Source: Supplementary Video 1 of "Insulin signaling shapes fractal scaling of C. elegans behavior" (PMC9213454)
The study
The authors keep single C. elegans adults in a microfluidic device for 3 days, film their swimming at 20 frames per second, and analyse how long each bout of activity or inactivity lasts, comparing feeding conditions and insulin-signaling mutants (daf-2, daf-16).

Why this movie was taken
It shows the fed wild-type condition (N2, supplied with E. coli OP50, 25 °C) and how activity is scored. Upper panel: the array of 50 numbered chambers, made to hold one animal each; green is not a fluorescent marker but marks pixels that changed from the previous frame. The red box marks animal 26. Lower panel, for animal 26: green line, number of green pixels within its chamber; blue line, high for active and low for inactive, using a threshold of 12 pixels/frame; dashed vertical line, the current frame; x axis apparently in seconds. The printed clock runs from 0 to 59 s of day 1. No scale bar.

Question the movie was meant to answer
How do fed wild-type animals move and hold their posture over time in the chambers, and how does the activity score follow this?

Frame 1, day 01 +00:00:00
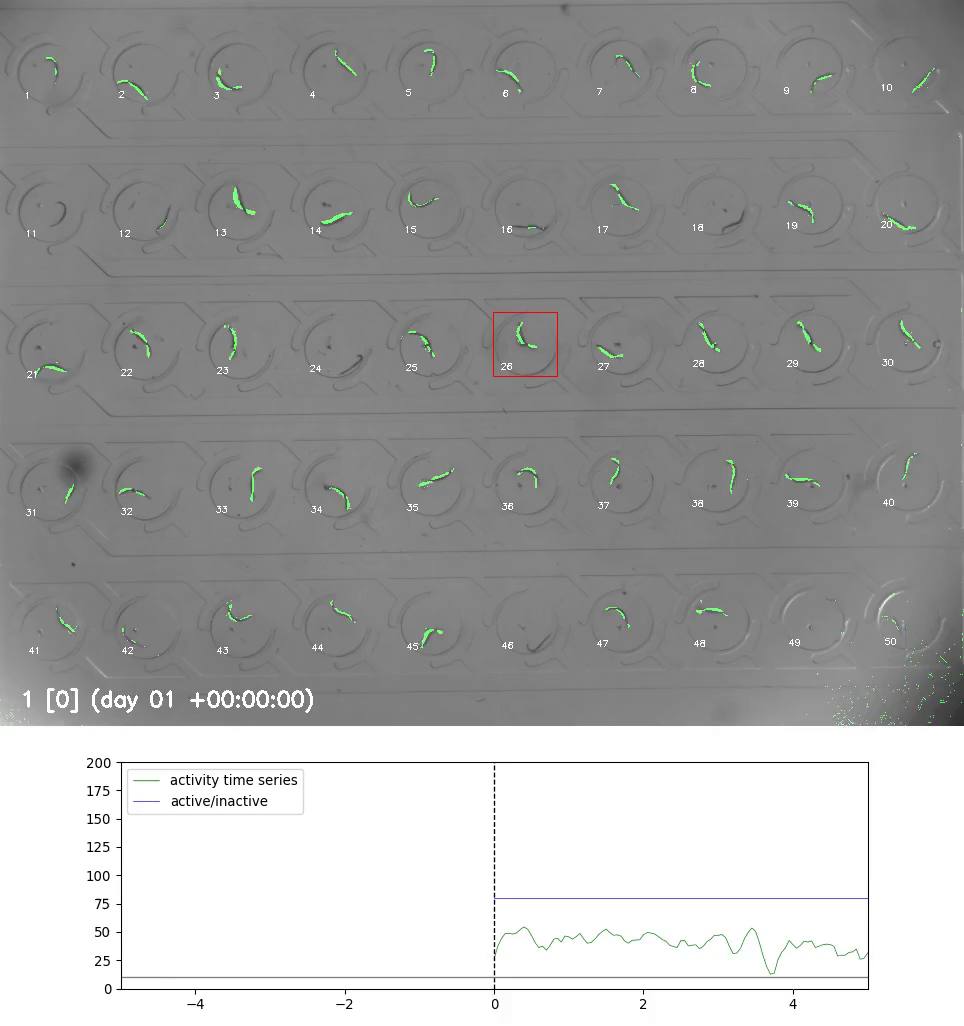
Each chamber is made to hold one adult *C. elegans* swimming in liquid with bacterial food. In swimming worms generally, cholinergic motor neurons contract body-wall muscle on one side while GABAergic neurons relax the other, and stretch feedback helps carry the bend along the body, giving C-shaped strokes about one to two times per second. Swimming worms also stop and restart spontaneously, a switch of neural state that feeding and insulin signaling (the DAF-2 receptor and the FOXO factor DAF-16) may shift. This fed wild-type recording probes how long each state lasts.

At time zero most animals are moving: pixel changes run along nearly the whole body in many chambers, and the bodies are caught as single arcs, shallow S-shapes or nearly straight, as expected at different stroke phases. A minority, including 11, 18, 24 and 46, show bent bodies with essentially no change, so they are still at this instant; one frame cannot separate a brief pause from lasting quiescence. Animals 16 and 32 change along only part of the body, so movement can be local. Animal 26 is curved and active, and its plotted next 5 s stay mostly at 30–55 pixels, with one dip near 3.7 s that remains just above threshold, probably a momentary slowing rather than a stop.

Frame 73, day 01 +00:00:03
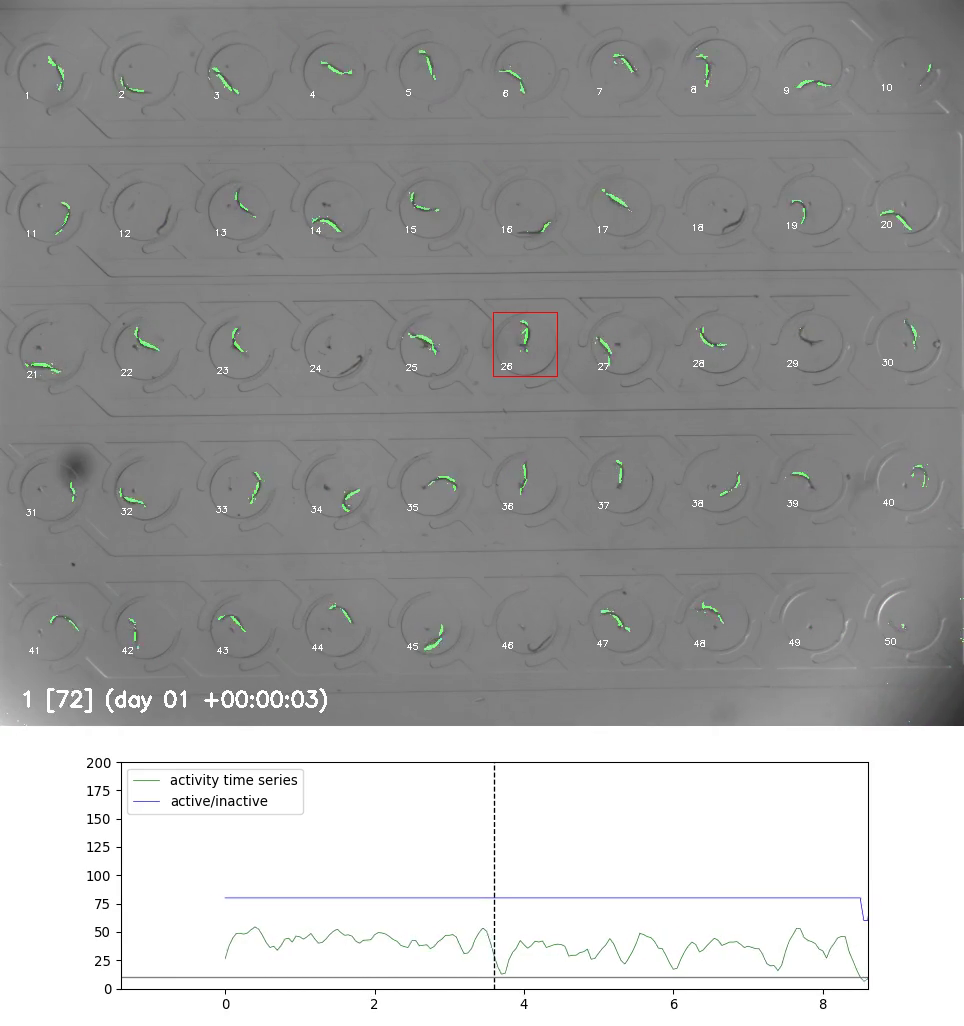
Most animals keep swimming by alternating body bends: 22, 34 and 43 re-form their curves in new orientations while staying near the same place, as expected if dorsal and ventral muscle keep exchanging contraction. In contrast, 18, 24 and 46 each lie with a nearly straight body and one hooked end throughout this 3.6 s interval; 18 does not move at all, and 24 and 46 make at most a faint twitch. That far outlasts a stroke reversal. Resting worms in liquid are known to hold a sharply bent posture (PMC7478975), so these three are probably in that rest state, with the motor rhythm suppressed; the molecular cause isn't visible.

Neighbours change state independently. Animal 11 holds a still curve, moves briefly near 1.4 s, stills again and starts moving steadily at about 3 s. Animal 12, also hooked, is still apart from small local movements. Animals 29, 33 and 42 fall almost still only for about a tenth of a second, so these are stroke reversals rather than rests.

Animal 26 remains active, its count falling toward the shallow dip. Its plotted future shows similar dips near 6 and 7.4 s, then a fall below threshold near 8.5 s, where the score begins to drop.

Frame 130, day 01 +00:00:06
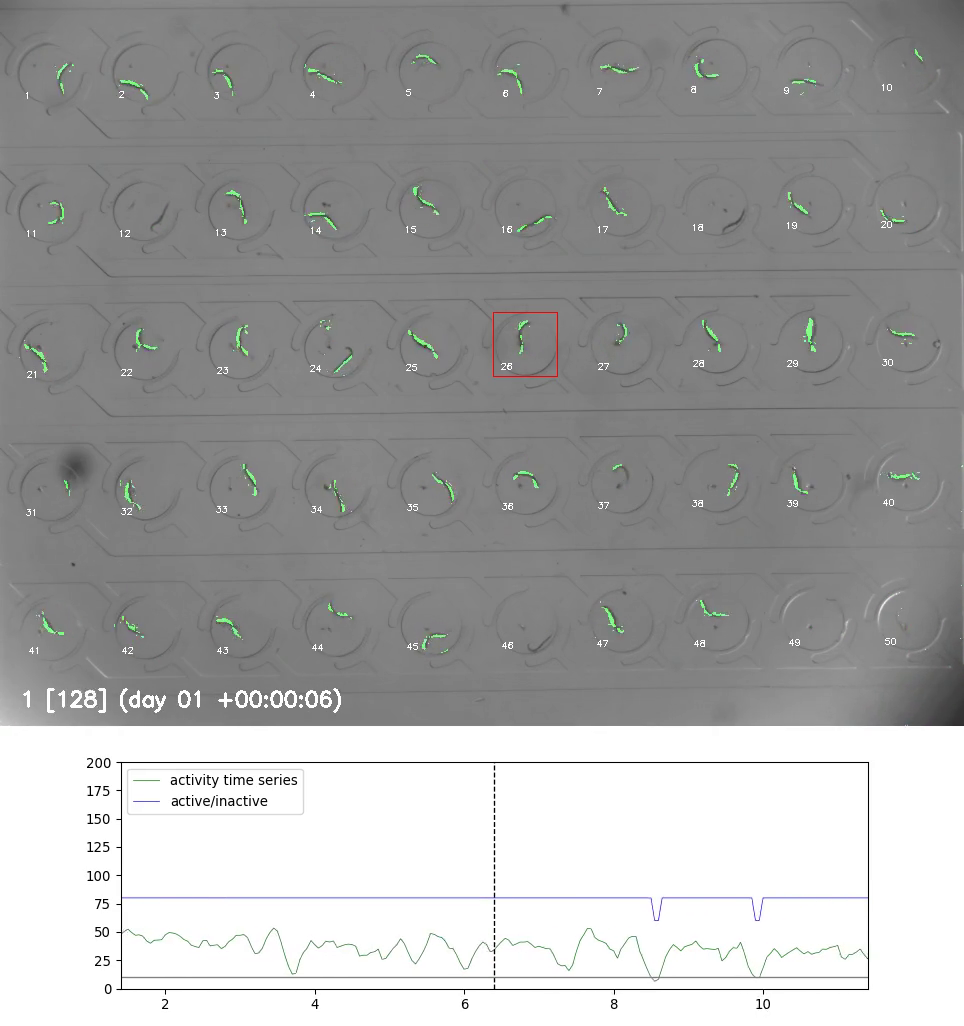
Animal 24 starts to leave its rest, but only in part of its body. Its straighter part makes a small movement near 4.7-4.9 s, stills for about 0.7 s, then sweeps from 5.6 s and carries the animal off the chamber wall, while the hooked end keeps its bend. This stuttering start suggests the motor circuit was held back rather than the muscle disabled, with the bent end released later than the rest; the neurons responsible can't be seen. Animal 29 bends vigorously, and 16 goes from partial to nearly whole-body motion, with a short stop around 5 s. Animal 12 is still at both ends of the interval but in a slightly different posture, so it moved in between. Animals 18 and 46 keep their hooked postures, extending both rests to at least 6 s.

Animal 26 re-forms its bends about 1.6 times per second and stays active, its count dipping to about 18 near 6 s. The coming fall below threshold lasts only about 0.1 s, as does another near 9.9 s. These are probably stroke reversals or momentary slowing, not rest like that of 18 and 46.

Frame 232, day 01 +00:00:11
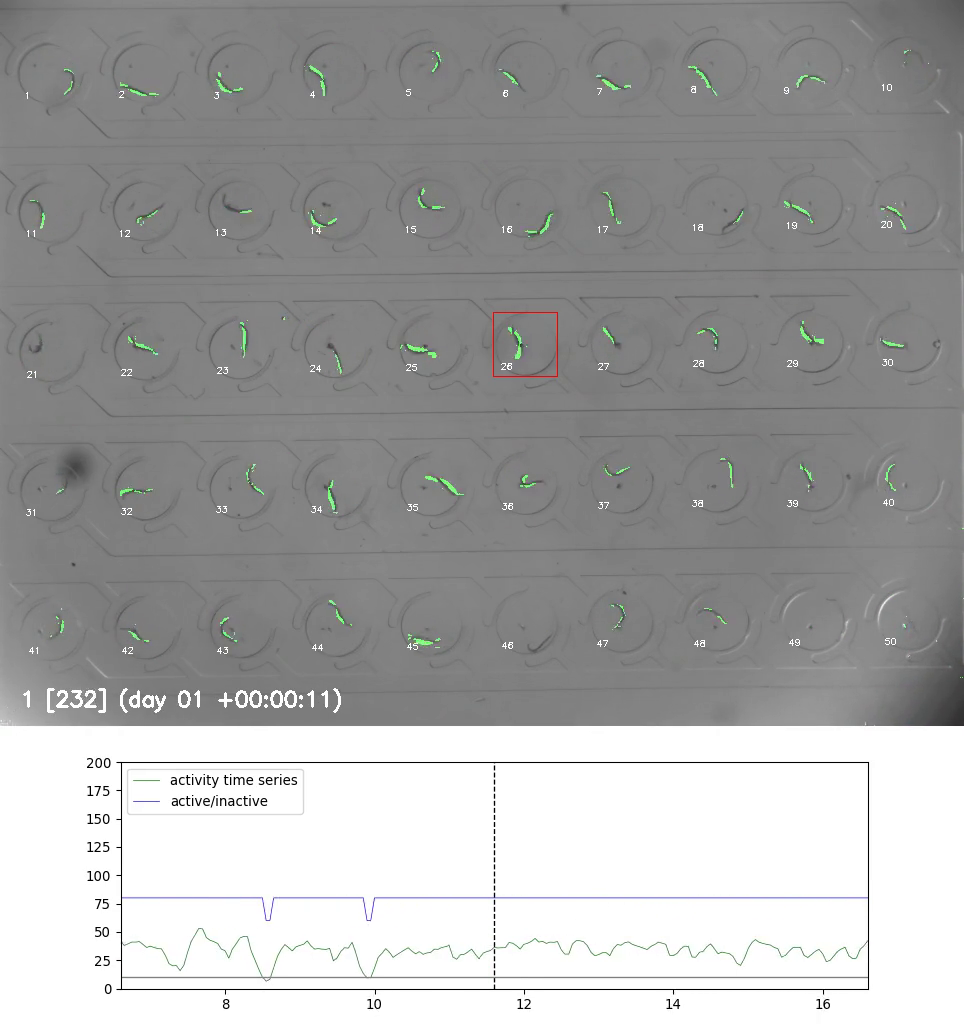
Most animals sustain their swimming rhythm, while animals leaving rest move in short bursts and over only part of the body. Animal 24 shows the bursts: it stills at 6.7-7.3 s, sweeps until about 8.8 s, stills twice more, then from 10.7 s moves only its straighter part while the hooked end stays tightly curled. Animal 12 likewise moves its trunk with its hooked end held, and 18, motionless apart from one twitch near 7.8 s, shows its first faint movement near 11.6 s. The same bent end is held in three animals, so motor drive probably returns regionally; whether it is head or tail can't be told here. In 13 both ends swing around a nearly still middle, which an ordinary stroke can produce.

Animal 21 swims until 11.3 s, then is curled and still, perhaps only briefly. Animal 46 shows the same bend throughout, at least 11 s, so long quiescence and an unhealthy animal both remain possible.

Animal 26 recovers at once from its two sub-threshold dips, caught with the body curved, supporting momentary holds. From about 10 s it strokes steadily at about 1.7 per second, and the plotted next 5 s stay active.

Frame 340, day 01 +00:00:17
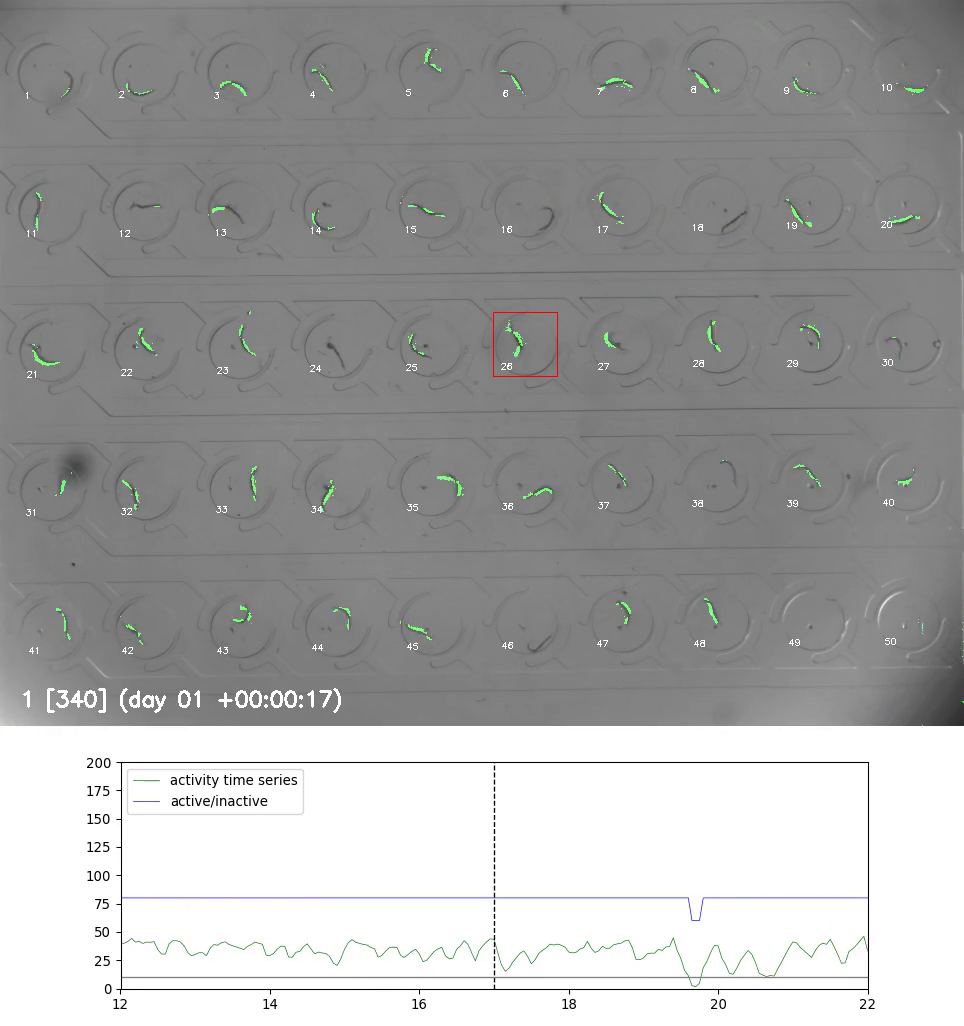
Animal 26 holds a steady swimming rhythm for this whole interval. Its body bends one way and back about 1.7 times per second and its count stays at about 20-45, so it is scored active throughout, probably because drive to alternating dorsal and ventral muscle continues without a break. The plotted future shows a deeper fall near 19.7 s, almost to zero but lasting only about 0.15 s, so probably another momentary halt.

Animal 18 begins to leave its long rest: its straighter part sweeps in bursts near 13.2, 15.4 and 16-16.6 s while the hooked end stays against the wall, the same sequence as in 24 and 12. Starting movement doesn't commit an animal to swimming, though: 24 stops its bursts at 11.7 s and then keeps one posture, with a tightly hooked end and straight trunk, to 17 s. Animal 12 moves, is still from roughly 13.8 to 16.8 s, then restarts at one end only. Animal 21 is swimming again by 11.7 s, so its curled stillness lasted about 0.3 s. Animal 16 is still from 16.7 s, and 30 and 38 are nearly still at this moment, of unknown duration. Animal 46 has kept its bend for 17 s, and quiescence or poor health remain unresolved.

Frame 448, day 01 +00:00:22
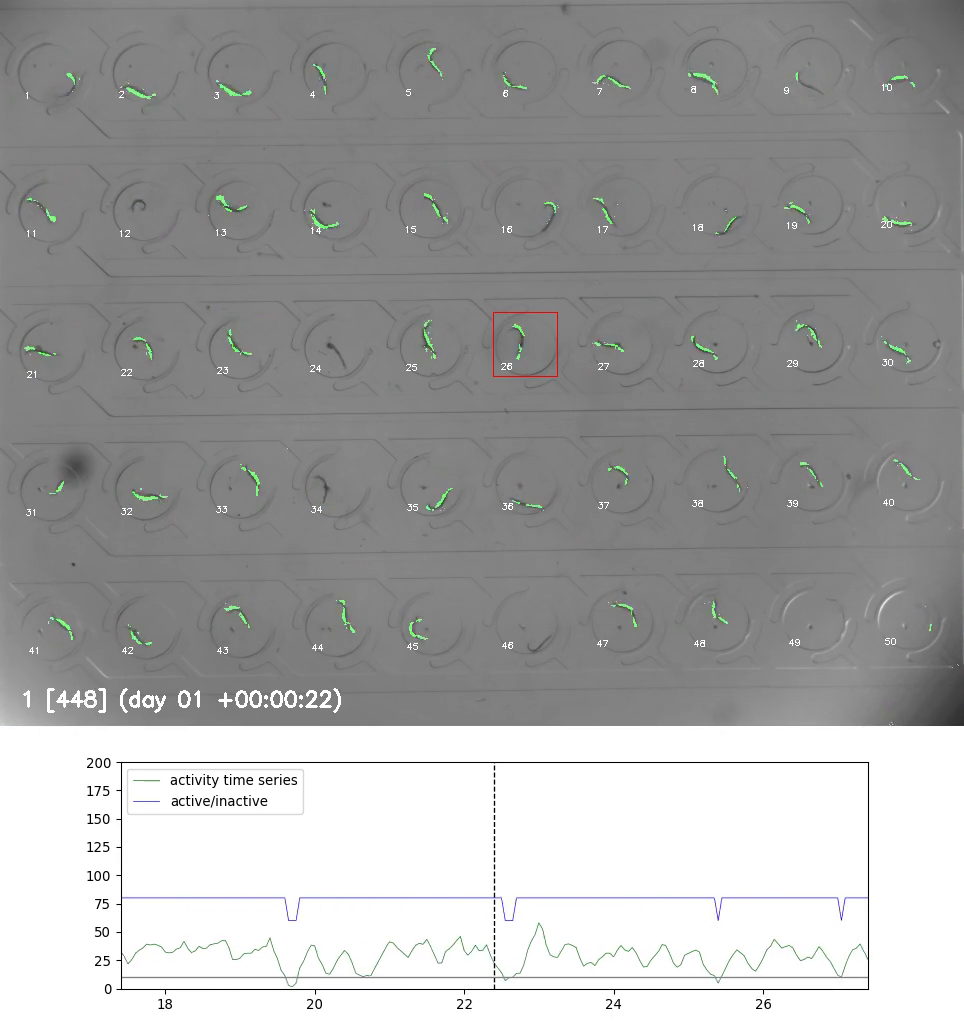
Animal 26 keeps swimming, but its strokes slow and become uneven. Between about 19.2 and 21.5 s it stays bent to one side and then to the other for roughly a second each, where a half-stroke had taken about 0.3 s. Within the first of these its count falls almost to zero near 19.7 s with the body curved, recovers within about 0.2 s, and nearly reaches threshold again near 20.7 s. The plotted future holds three more falls no longer than about 0.15 s, the first followed by a peak near 57. Holding one bend probably means the handover between dorsal and ventral muscle is delayed. Brief motionless pauses in a bent posture during swimming are known as posing (PMC7478975), and these holds fit that description.

Animal 15 shows a longer hold: it coils, lies still from 19.1 to 19.9 s, then sweeps vigorously at 20 s. Animal 18 continues its bursts: its trunk pulls away from the wall at 18-19 s and whole-body movement appears between short stops. Animal 16 alternates stillness with local and whole-body movement, and 12 is coiled and still from 21.9 s. Animals 30 and 38 moved again within about 0.2 s, so they were only reversing. Animal 24 keeps its hook, now for about 10 s, supporting a sustained pause; 46 remains unchanged at 22 s.

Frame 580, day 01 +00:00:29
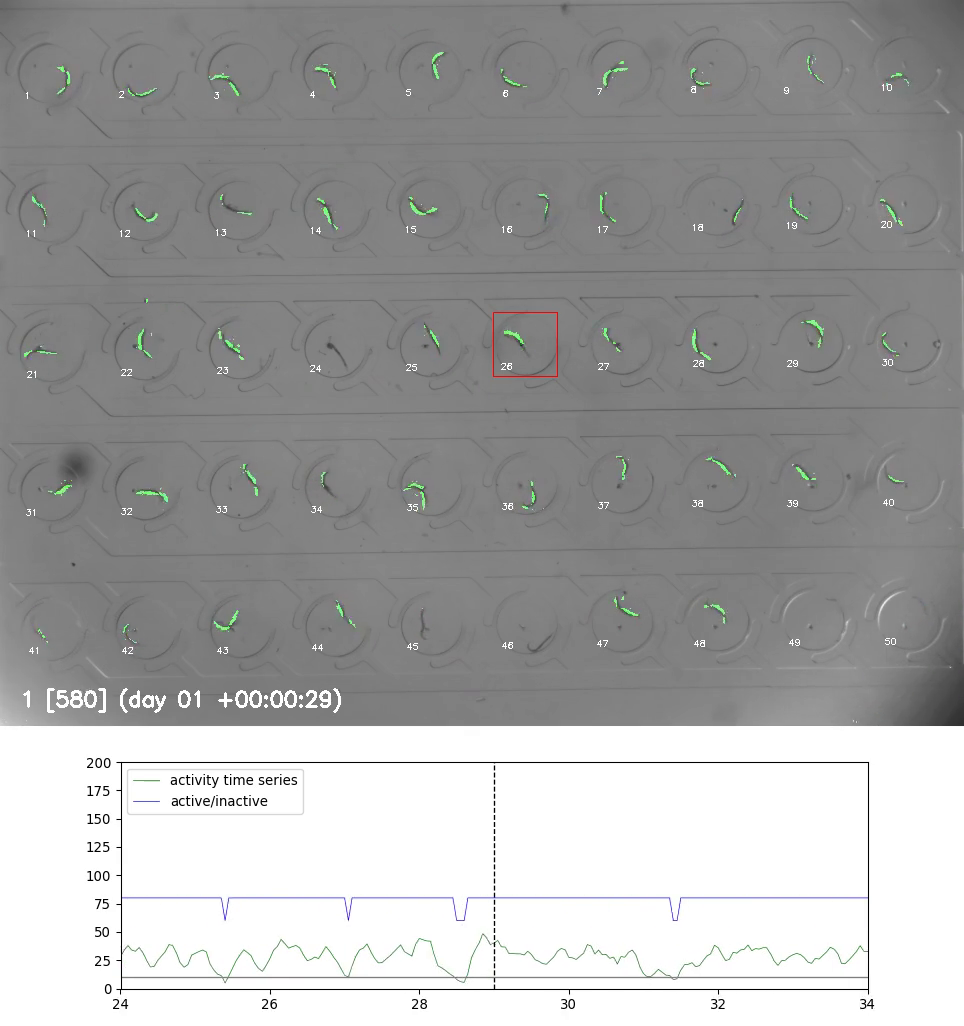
Animal 26 stays in its swimming state, but short holds interrupt the rhythm more often. Its body re-forms curves at only about 1.1 strokes per second, down from 1.7, between four sub-threshold falls near 22.6, 25.4, 27.0 and 28.5 s, each lasting 0.05-0.15 s. At most of them it is bent to one side, and at 28.5 s one end still moves. Recovery to about 40-50 after the last suggests that alternating muscle drive resumes promptly. The plotted future contains just one more such fall, near 31.4 s.

Animal 12 completes its return to swimming. Having been still or moving only in part since the start, it bends over its whole body between stops and, after a last low spell at 26.3-26.9 s, swims without a break. Animal 18 is less advanced, coiling still at 26.0-26.5 s between whole-body sweeps. Animal 45 goes the other way: it stops swimming at about 25.3 s and lies nearly still with one end hooked, shifting posture around 27.6-28.2 s, so its rest is broken by movement. Animal 13 keeps swimming with holds of about 0.2 s. These opposite, independent transitions support a reversible suppression of motor drive within each animal. Animal 24 keeps its hook for about 17 s, and 46 its bend for 29 s; quiescence and poor health remain unresolved for 46.

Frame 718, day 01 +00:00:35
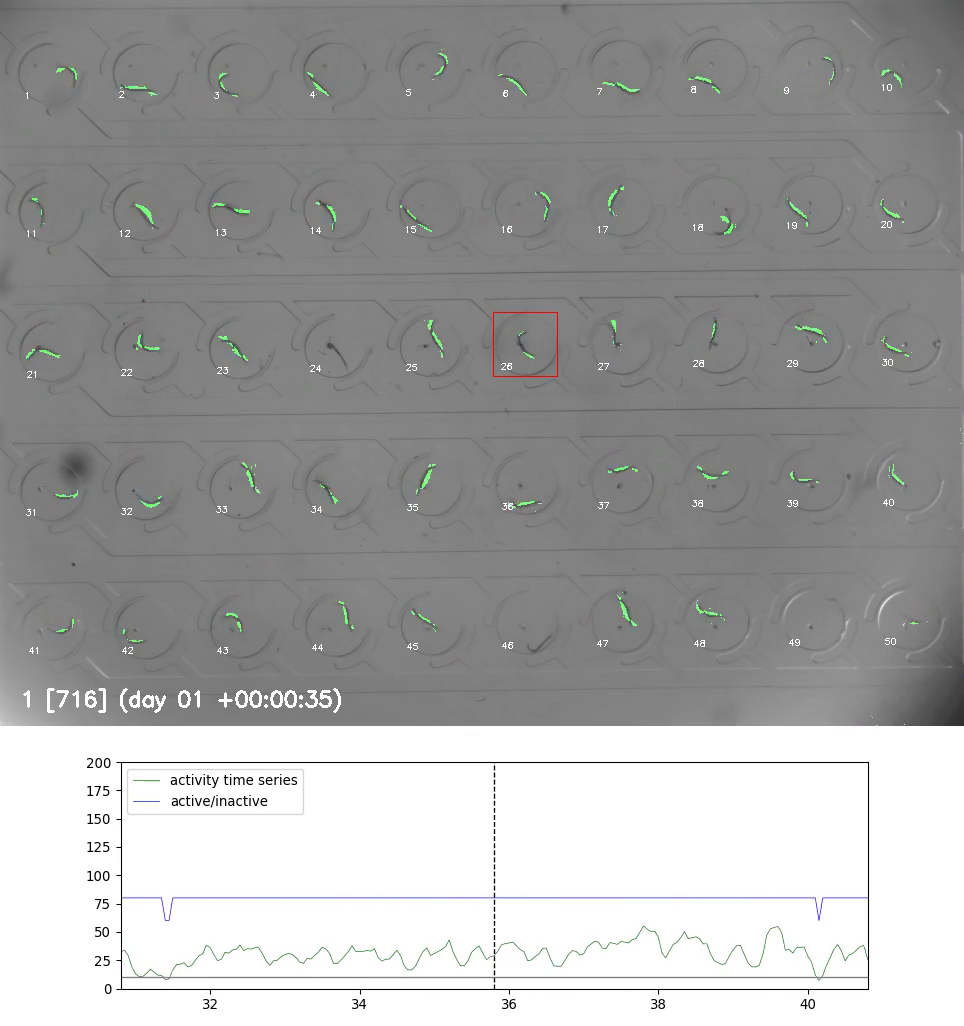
Animal 26 returns to a steadier swimming rhythm. Its count first lingers near threshold from about 31.0 to 31.5 s, with only about 0.1 s scored inactive near 31.4 s; it then stays at about 17-43 to 35.8 s while the body strokes about 1.5 times per second. Its body is now bent, with both ends moving around a nearly still middle. Both ends can swing this way in a C-shaped stroke, so this need not mean regional loss of motor drive. The plotted future shows stronger movement, peaking near 55, and one brief fall near 40.1 s.

Animal 18 completes its return to swimming: it is still at 30.4-30.8 and 32.2-32.7 s and nearly still in a curl around 34-34.5 s, then bends its whole body continuously from about 35 s, some 20 s after its first sweeps. Animal 16 no longer stops, and its movement keeps growing. Animal 45 ends its broken rest at about 30.4 s and soon swims at full strength. Motor drive was therefore held back reversibly in all three, and came back slowly in 16 and 18 but within about 2 s in 45. Animals 21 and 35 are caught curled and still near 30.1 and 34.7 s for only 0.1-0.2 s, so these are stroke reversals.

Animal 24 keeps its hook for about 23 s and 46 its bend for nearly 36 s, while active neighbours show these are individual states.

